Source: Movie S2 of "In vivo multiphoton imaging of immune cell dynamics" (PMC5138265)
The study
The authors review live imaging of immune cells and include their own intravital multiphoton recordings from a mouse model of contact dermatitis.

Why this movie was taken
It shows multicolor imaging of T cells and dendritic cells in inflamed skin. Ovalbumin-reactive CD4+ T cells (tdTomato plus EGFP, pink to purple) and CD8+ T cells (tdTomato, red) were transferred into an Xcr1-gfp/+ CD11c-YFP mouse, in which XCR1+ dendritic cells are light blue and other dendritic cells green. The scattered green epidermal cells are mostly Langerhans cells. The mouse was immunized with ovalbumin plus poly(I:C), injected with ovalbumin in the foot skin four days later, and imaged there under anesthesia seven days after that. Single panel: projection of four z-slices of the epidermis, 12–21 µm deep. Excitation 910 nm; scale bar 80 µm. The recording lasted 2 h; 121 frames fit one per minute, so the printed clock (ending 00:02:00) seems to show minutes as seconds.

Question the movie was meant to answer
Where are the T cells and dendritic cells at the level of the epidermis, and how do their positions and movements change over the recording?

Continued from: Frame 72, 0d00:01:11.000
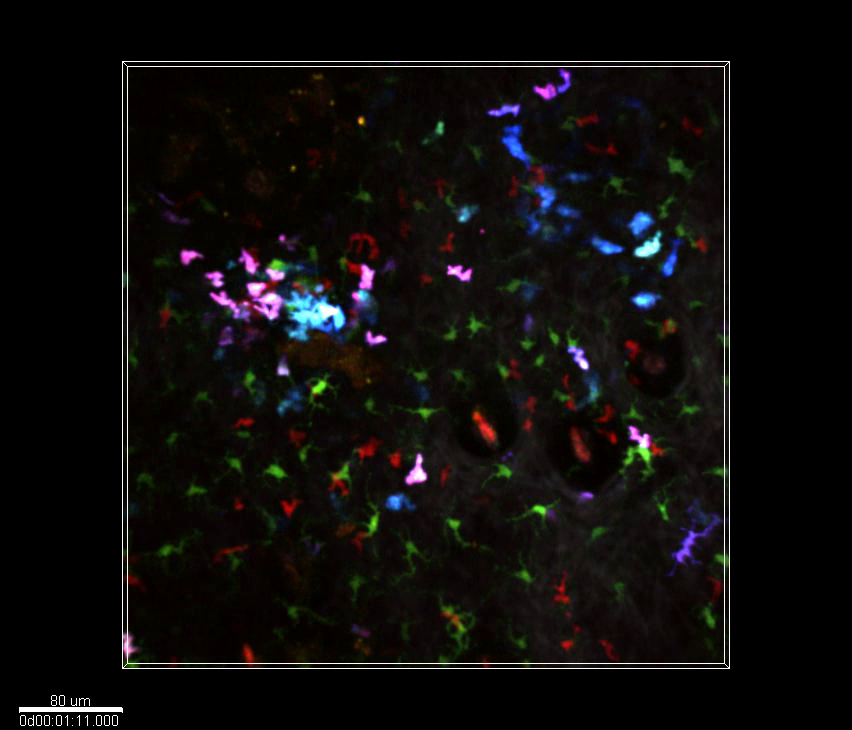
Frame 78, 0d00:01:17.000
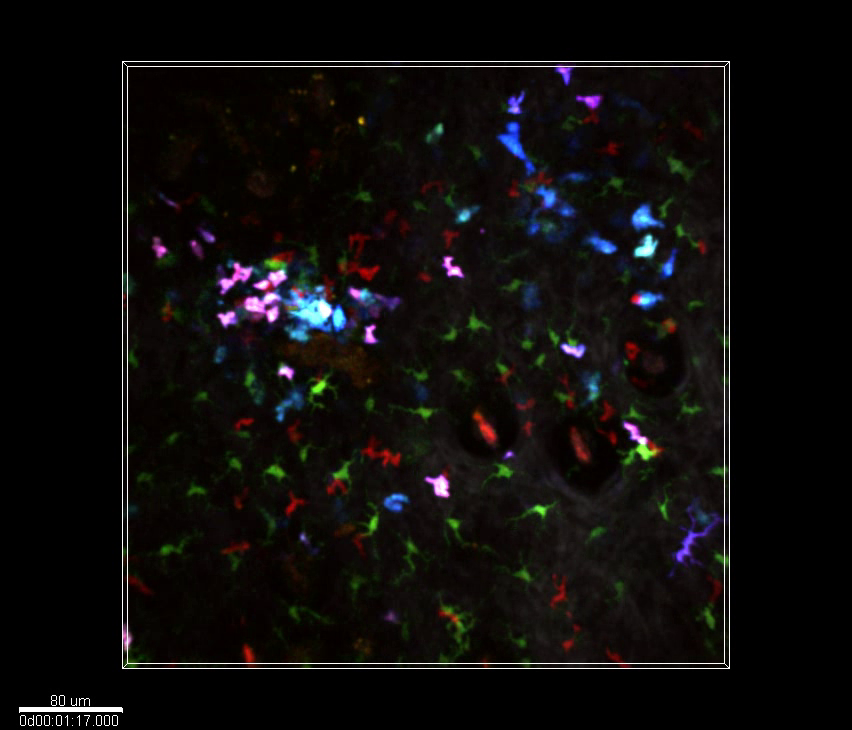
The CD4+ T cells around the large XCR1+ cluster exchange in both directions at once. Several flank cells pack closer together beside the dendritic core, one moving inward by about 10 µm, while a peripheral cell crawls steadily outward for roughly 23 µm (4 µm/min) and dimmer ones fade or appear, probably changing depth. This supports ongoing turnover around a stable platform. On the opposite side, a CD4+ cell moves onto the small XCR1+ cell by about 74 minutes, after which fainter CD4+ signal stretches away, suggesting another short visit.

Searching continues elsewhere: a bright CD4+ cell below the cluster crawls about 20 µm to a CD8+ cell, and the one probing an XCR1+ cell near the follicles becomes compact and shifts away. CD8+ signal appears against an XCR1+ cell above a follicle from about 74 minutes and remains, long enough for antigen sampling but not proof of it. The perifollicular CD4+ cell stretches toward the follicle with its lower end still at the Langerhans cell, so the loose tether has lasted 77 minutes.

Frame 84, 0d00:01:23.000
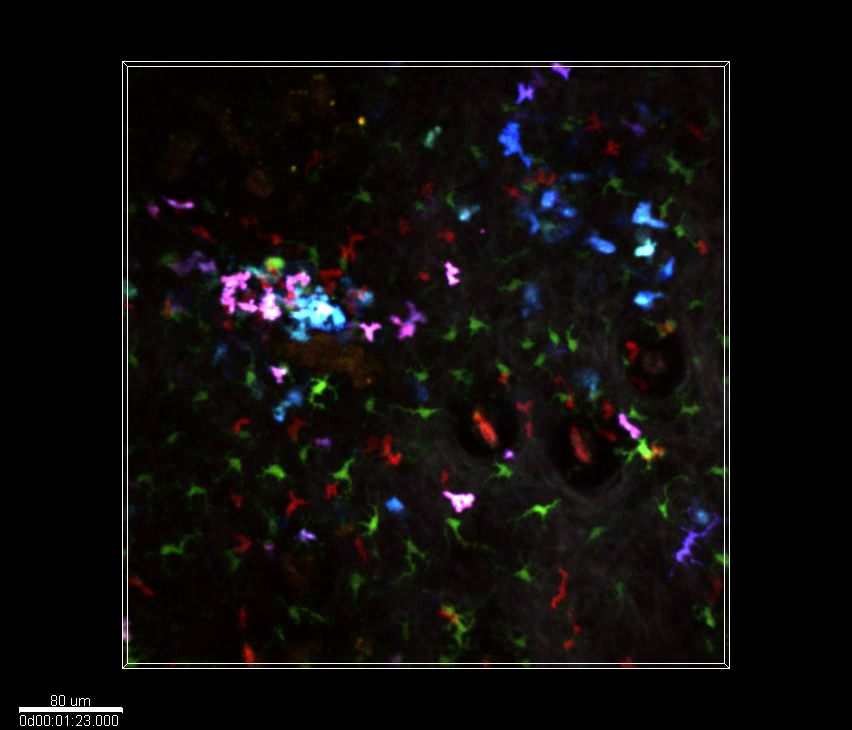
Both T cell types now sample the small XCR1+ dendritic cell beside the large cluster, one after the other. The CD4+ T cell visiting it crawls off by about 79 minutes, covers roughly 40 µm in six minutes (near 7 µm/min) and meets another dim CD4+ cell, where their signals merge into one many-lobed body, probably overlap. As it leaves, CD8+ signal slides from above onto the same XCR1+ cell, so one dendritic cell could present antigen to both, though projection cannot prove contact.

At the opposite flank, CD4+ cells join into a tighter arc around the unchanged core, and dim ones approach from above, supporting exchange over dispersal.

The CD8+ visit to the XCR1+ cell above the follicle ends around 80 minutes, after about six minutes, so it was not a stable arrest. The CD4+ cell near the follicles fades, probably deeper, while the bright one below the cluster leaves its CD8+ neighbour, crawling about 20 µm. The perifollicular CD4+ cell shortens but stays by its Langerhans cell at 83 minutes.

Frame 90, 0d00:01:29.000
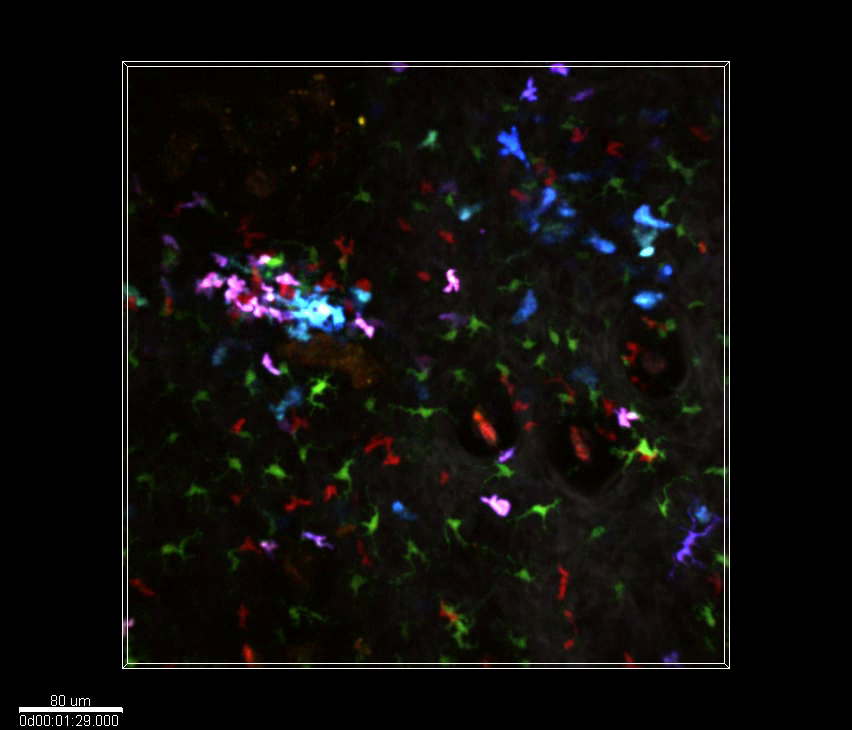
The CD4+ T cells keep their encounters short, even with one another. The two that met beside the large XCR1+ cluster part within about two minutes, confirming that their merged body was overlap. One crawls roughly 25 µm outward, mostly in the first three minutes, the other a similar distance downward, and both dim, probably moving deeper. Below the follicles, the bright CD4+ cell travels nearly 30 µm (5 µm/min) toward a Langerhans cell without yet reaching it. A dim one covers a similar distance to a spot between a CD8+ cell and small XCR1+ cells.

At the cluster, the tight CD4+ arc opens outward again, with CD8+ signal visible among its members, fitting continued exchange around the unchanged core. CD8+ signal also remains on the small neighbouring XCR1+ cell, the longest such overlap so far, though projection cannot prove contact.

The perifollicular CD4+ cell contracts into a lobed body nearer the follicle, its gap from the Langerhans cell body widening. Only contact through dendrites remains plausible, so at 89 minutes the follicle niche again competes with the Langerhans cell as its anchor.

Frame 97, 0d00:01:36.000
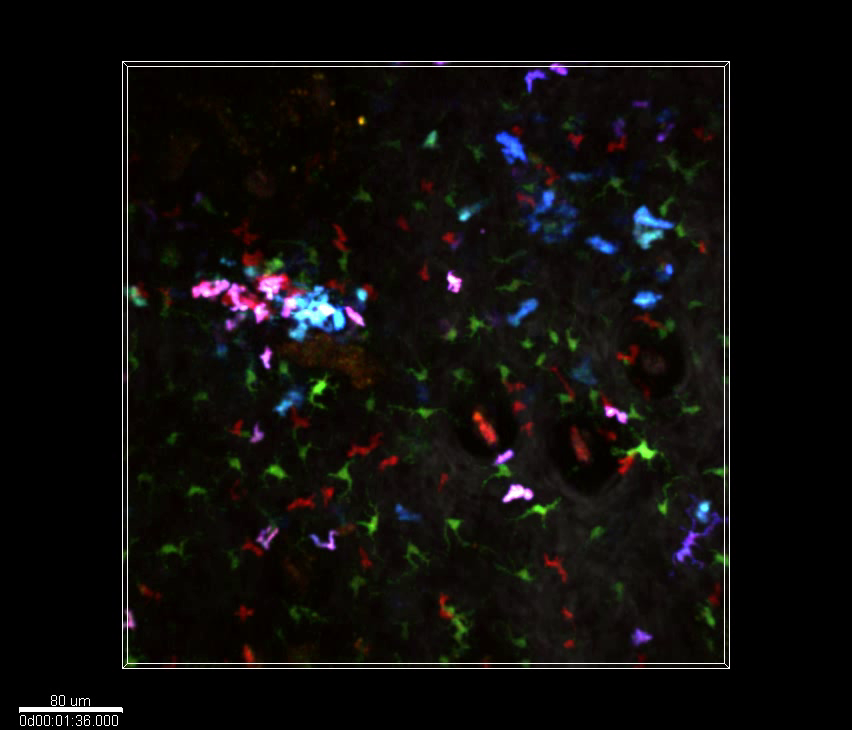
The CD4+ T cells keep rotating around the large XCR1+ cluster, now pulling back together, and CD8+ T cells join them. CD4+ cells on the flank pack into a denser band without a clear gain, while CD8+ signal among them nearly doubles, so this niche now gathers both types. One CD4+ cell on the opposite side moves about 10 µm in toward the unchanged core, and the dim cells beyond fade, probably deeper. The cluster's top is less fixed than the core: a CD4+ cell overlaps the CD11c-YFP+ cell there until about 92 minutes, then the overlap ends and the dendritic cell dims, perhaps sinking. CD8+ signal on the small XCR1+ neighbour weakens by 96 minutes, after roughly a quarter of an hour.

Elsewhere a dim CD4+ cell crawls about 25 µm from the small XCR1+ cells, brightening as it probably rises. The bright one below the follicles goes nearly 20 µm to the edge of its Langerhans cell.

At the perifollicular Langerhans cell, an overlapping CD8+ cell slides off toward the follicle. The long-staying CD4+ cell stretches along the follicle, its gap wider still, which strengthens the niche explanation.

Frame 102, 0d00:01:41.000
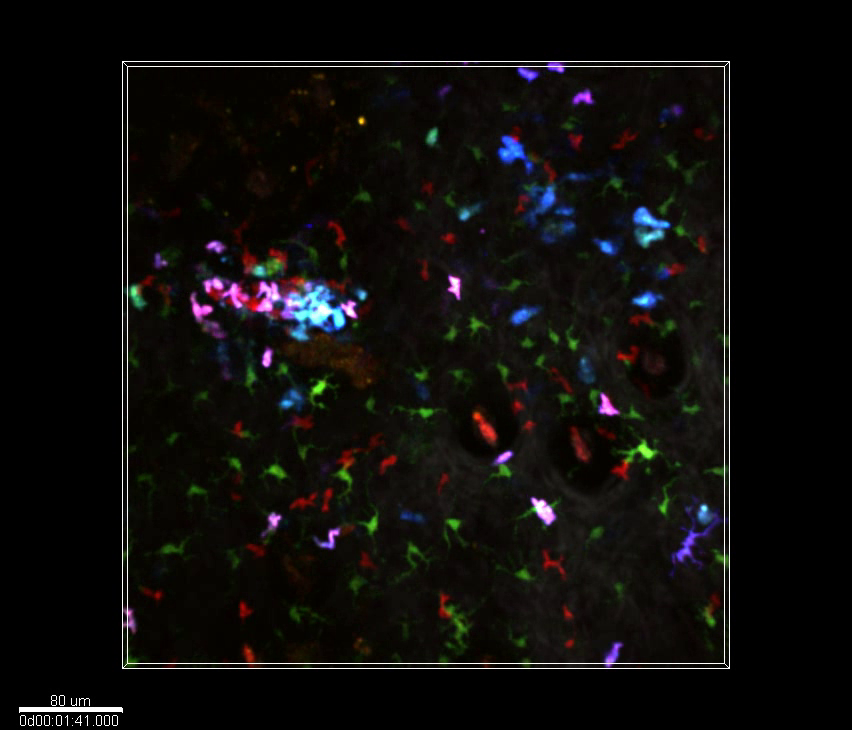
The bright CD4+ T cell below the follicles slows as it reaches its Langerhans cell. It crawls roughly 20 µm in three minutes, then overlaps the dendritic cell and mainly changes its lobes until 101 minutes. That fits a local stop signal, perhaps retained antigen, but earlier visitors also paused before leaving. Near the upper XCR1+ cluster, another CD4+ cell brightens while covering about 35 µm (7 µm/min), probably rising, whereas the dim one that had risen below the large cluster fades, probably deeper.

At the large cluster, the packed CD4+ band loosens again into separate, bent bodies. A CD4+ cell appears above them from about 99 minutes, while the opposite cell draws closer to the unchanged core, so exchange continues.

The perifollicular CD4+ cell compacts and shifts about 9 µm farther from its first Langerhans cell, weakening the tether explanation further. Most CD8+ cells still reshape locally, though CD8+ signal now lies against an XCR1+ cell above the follicles.

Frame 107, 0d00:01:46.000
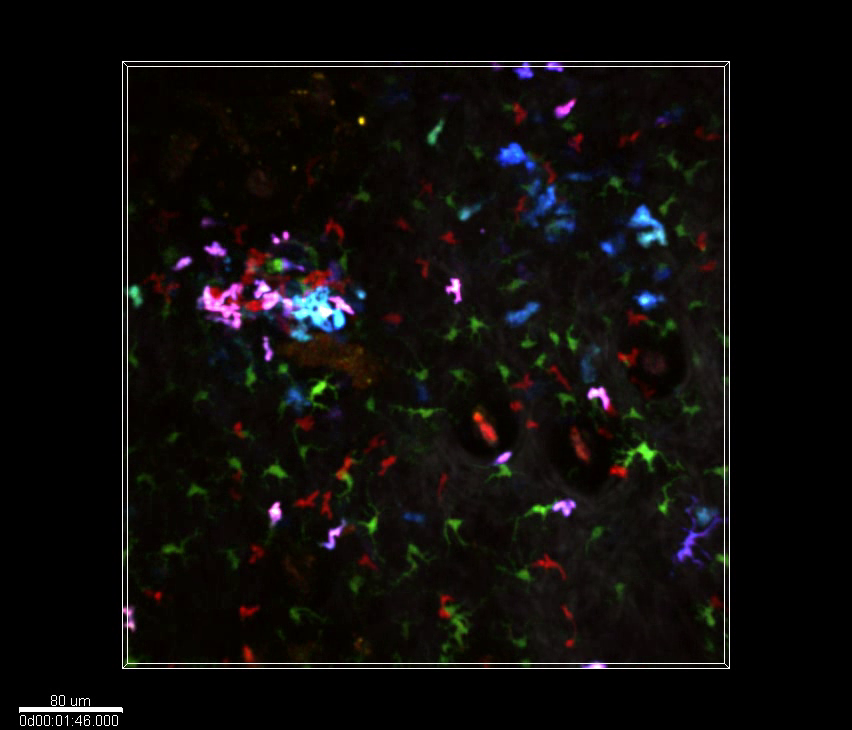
The bright CD4+ T cell leaves the Langerhans cell below the follicles, so its slowing there was another pause rather than arrest. It overlaps the dendritic cell until about 103 minutes, then slides off along one side, dimming, and ends roughly 16 µm away. A five-minute visit fits antigen sampling without a lasting stop signal. Below the large cluster, a dim CD4+ cell, probably deeper, crawls nearly 30 µm in three minutes (about 9 µm/min), among the fastest so far. It heads for a second dim CD4+ cell near an XCR1+ dendritic cell; from about 105 minutes only one is visible, so one has faded or they overlap.

At the cluster, the loose flank CD4+ cells pack together again, while a peripheral one brightens and moves about 17 µm inward. Another appears over the top of the core from about 103 minutes, then fades, and CD8+ signal strengthens there. The dendritic core stays, so this looks like repeated loosening and regrouping.

The CD4+ cell between the follicles bends and shifts about 10 µm, still lingering in that niche. The CD8+ overlap with the XCR1+ cell above the follicles has ended.

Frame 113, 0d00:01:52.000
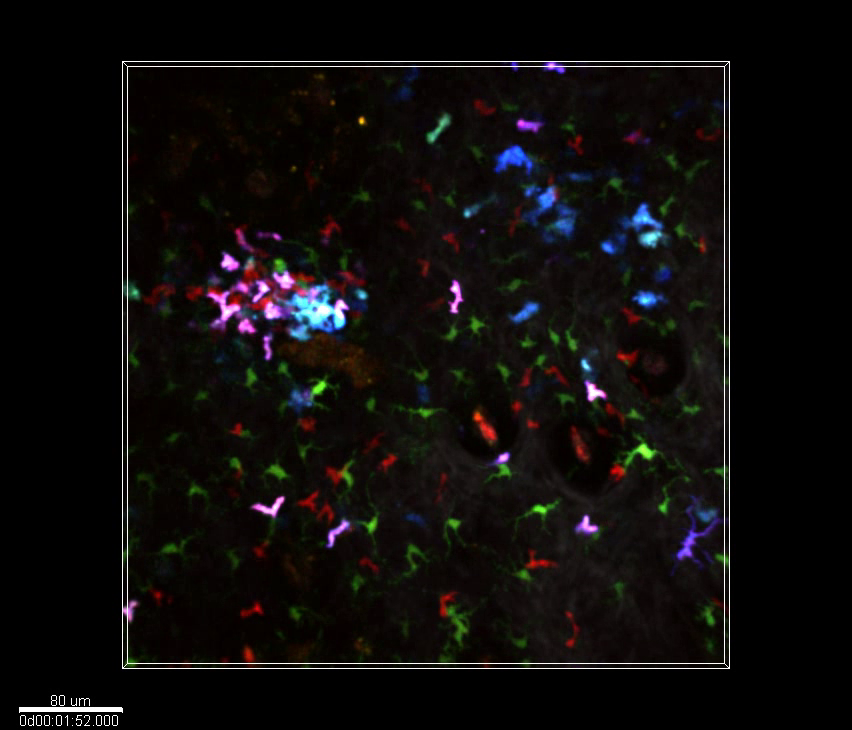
The CD4+ T cells at the large XCR1+ cluster regroup again. The packed flank opens into separate bodies that spread toward the unchanged core, while the cell above moves inward about 15 µm and more distant ones fade, probably deeper. CD8+ signal now lies at the outer flank, so both T cell types share this niche. Below it, faint CD4+ signal overlaps an XCR1+ dendritic cell from about 111 minutes, probably one of the dim cells that were approaching, though its path is hard to follow.

The bright CD4+ cell goes from one Langerhans cell to the next. It keeps moving off the first, crawls about 20 µm, then slows as it meets a smaller, dimmer Langerhans cell at about 110 minutes and lies against it at 112, so slowing again coincides with a dendritic cell, though that alone does not show antigen recognition. Above the upper XCR1+ cluster, a CD4+ cell travels about 30 µm, dimming and then brightening, probably by dipping deeper. A CD8+ cell nearby covers a similar distance (4–5 µm/min), another exception to confinement.

The CD4+ cell between the follicles only reshapes, but an XCR1+ cell brightens beside it in the last minute, perhaps rising, so a dendritic cell could also help hold it there.

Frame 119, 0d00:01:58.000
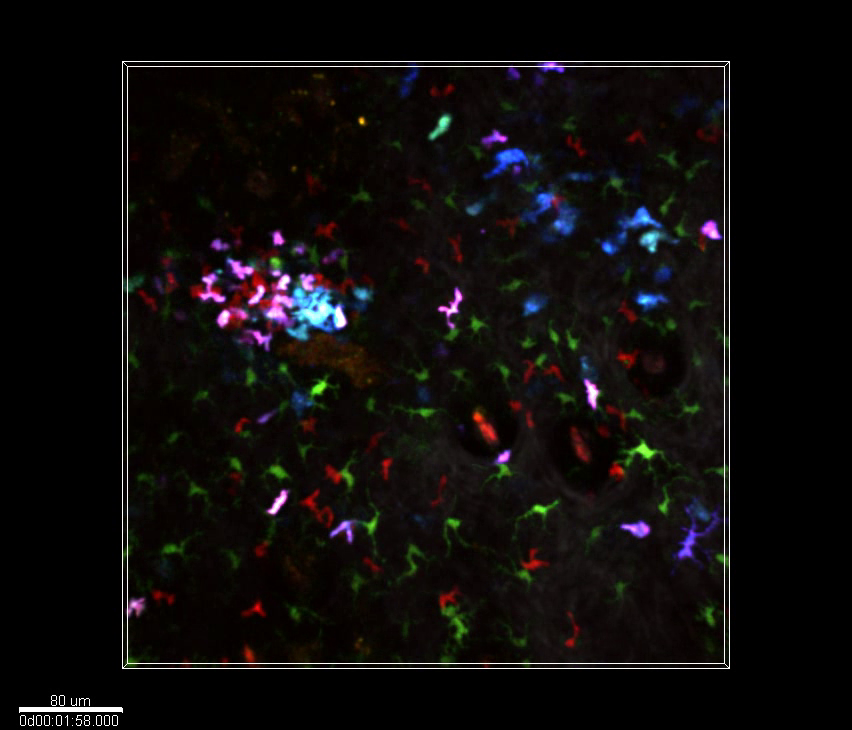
The CD4+ T cells are still searching near the end of the recording. The CD4+ cell that had slowed at the smaller Langerhans cell overlaps it until about 115 minutes, a stay of roughly five minutes, then moves on, ending nearly 40 µm from where it lay at 112 minutes (6 µm/min). It heads toward a branched cell whose signal differs from that of the Langerhans and XCR1+ cells, so that target may not be a dendritic cell. The CD4+ signal on the XCR1+ cell below the large cluster pulls away by about 114 minutes and stretches off, roughly 25 µm from where it lay, confirming a visit of only minutes. At the upper XCR1+ cluster, a CD4+ cell reaches down toward an XCR1+ cell at about 115 minutes, then moves on, while another enters from outside the imaged area.

At the large cluster, flank cells rearrange and dimmer ones appear above, but one bright CD4+ cell stays against the core's outer edge, so a longer contact may coexist with rapid exchange.

The CD4+ cell between the follicles stretches without leaving as the neighbouring XCR1+ cell dims, weakening that cell's case as its anchor. Most CD8+ cells still reshape locally among stationary Langerhans cells.

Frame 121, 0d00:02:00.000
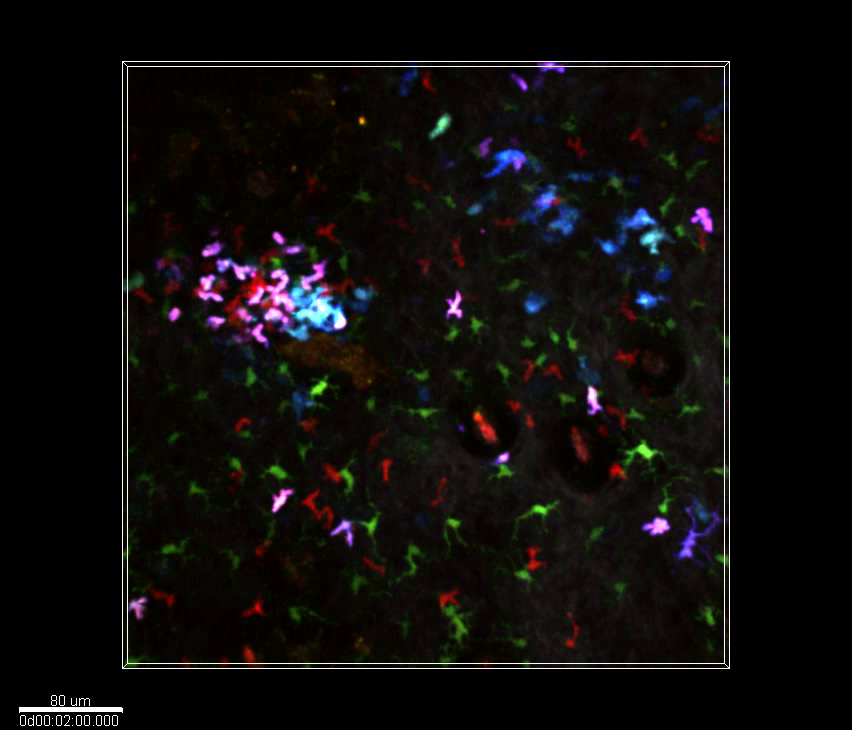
The CD4+ T cells are still migrating when the recording ends. The one below the follicles covers about 16 µm in two minutes (8 µm/min), changing from elongated to many-lobed as it nears the branched cell of uncertain type, but contact is not yet clear. At the upper XCR1+ cluster, CD4+ signal strengthens over a dendritic cell while a nearby CD4+ cell dims. The one below the large cluster fades, probably deeper.

At the large cluster, a dim CD4+ cell brightens as it comes about 18 µm inward, and two more brighten at the periphery, probably rising. The bright CD4+ cell stays against the core's outer edge, so brief visits and a longer contact coexist.

The CD4+ cell between the follicles only shortens. Having drifted from its first Langerhans cell, it fits niche retention better than stable antigen arrest. Most CD8+ cells again reshape locally. Over two hours, then, a mobile CD4+ population turns over around largely stationary dendritic cells, yet the large cluster ends with about four times the CD4+ signal it had at first and many CD8+ cells that were not there, so arrivals have outpaced departures. Antigen recognition itself remains untested here.

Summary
Ovalbumin-reactive T cells search inflamed epidermis through a fairly fixed antigen-presenting cell network, and both T cell types accumulate at one site. Most CD11c-YFP+ Langerhans cell bodies hold their places: about 87% still have one within 8 µm at 30 minutes and 70% at 120. The core of the large XCR1+ cluster persists, but the XCR1+ cell at its top thins away by about an hour, and the upper XCR1+ group loses about half its signal by 39 minutes. Travelling CD4+ T cells crawl at about 2–9 µm/min, usually visiting dendritic cells for minutes and often changing depth. One stayed at or near a perifollicular Langerhans cell for about 80 minutes, then drifted along the follicle to end nearly 50 µm from its start.

Around the large cluster, CD4+ cells repeatedly pack and loosen, but the net change is a gain. CD4+ signal is flat until about 30 minutes, then rises about fourfold by the last ten minutes; a few CD4+ cells are resolvable at 0 minutes, about a dozen at 71 and roughly twenty at 120. CD8+ signal there is almost absent at first, climbs from about 30 minutes and rises again after 90. Away from the cluster CD4+ signal shows no such rise. Most other CD8+ cells reshape locally, so they look like slow patrollers.

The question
The movie answers this largely. CD8+ T cells are scattered among Langerhans cells, with some joining the large cluster, while CD4+ T cells are both scattered and concentrated there (0, 71 and 120 minutes). Among cells away from the cluster that could be followed, the median displacement in eight minutes was 8.5 µm for CD4+ and 2.7 µm for CD8+ cells; 18 of 31 CD4+ tracks but only 6 of 70 CD8+ tracks ever exceeded 15 µm. Fast or fading cells are harder to follow, so the CD4+ value is probably too low. This fits CD8+ T cells favouring the epidermis and CD4+ T cells the dermis, and the slow, dendritic movement described for epidermal resident-memory T cells (PMC4099935).

Movie S1 of the same paper, apparently the same field deeper, shows far more CD4+ than CD8+ cells. When a CD4+ cell fades near the follicles at about 48 minutes, one appears at the same place in the deeper recording, supporting a depth change there. Elsewhere, arrival from the side and from below cannot always be separated, nor contact from overlap, and it is unclear whether every XCR1+ cell is intraepidermal. Antigen recognition was not tested.

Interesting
CD4+ T cells accumulate on one flank of the large XCR1+ cluster, with CD8+ cells intermixed (39, 71, 120 minutes). CD4+ signal around the cluster also roughly doubles in the deeper recording, so an upward shift of the same cells is not enough to explain the gain. Chemokine-driven recruitment to a local presentation site is likely. In contact hypersensitivity, dermal dendritic cell–T cell clusters form around vessels and support CD8+ T cell activation (PMC8426509). I am confident of the gain, less so of its cause. CXCR3, CCL5 or MHC class II blockade would test it.

One CD4+ T cell lingers around a perifollicular Langerhans cell and then the follicle for two hours, while others pass. In mouse skin, CD4+ T cells cluster around follicles, stay motile while confined, and gather there even without MHC class II (PMC4866325), which favours a follicle cue over retained antigen. Its path is continuous, so I am fairly sure of its identity but not of the mechanism. Co-transferred CD4+ cells of irrelevant specificity, calcium reporters or Langerhans cell depletion would help.

A branched cell in the lower follicle-side region keeps its place throughout. Its signal resembles that of the dimmer CD4+ T cells more than that of the dendritic cells, yet it is larger, branched and immobile. An autofluorescent cell such as a melanocyte is possible; its identity is a guess. Spectral imaging, reporter-negative mice and later staining would settle it.

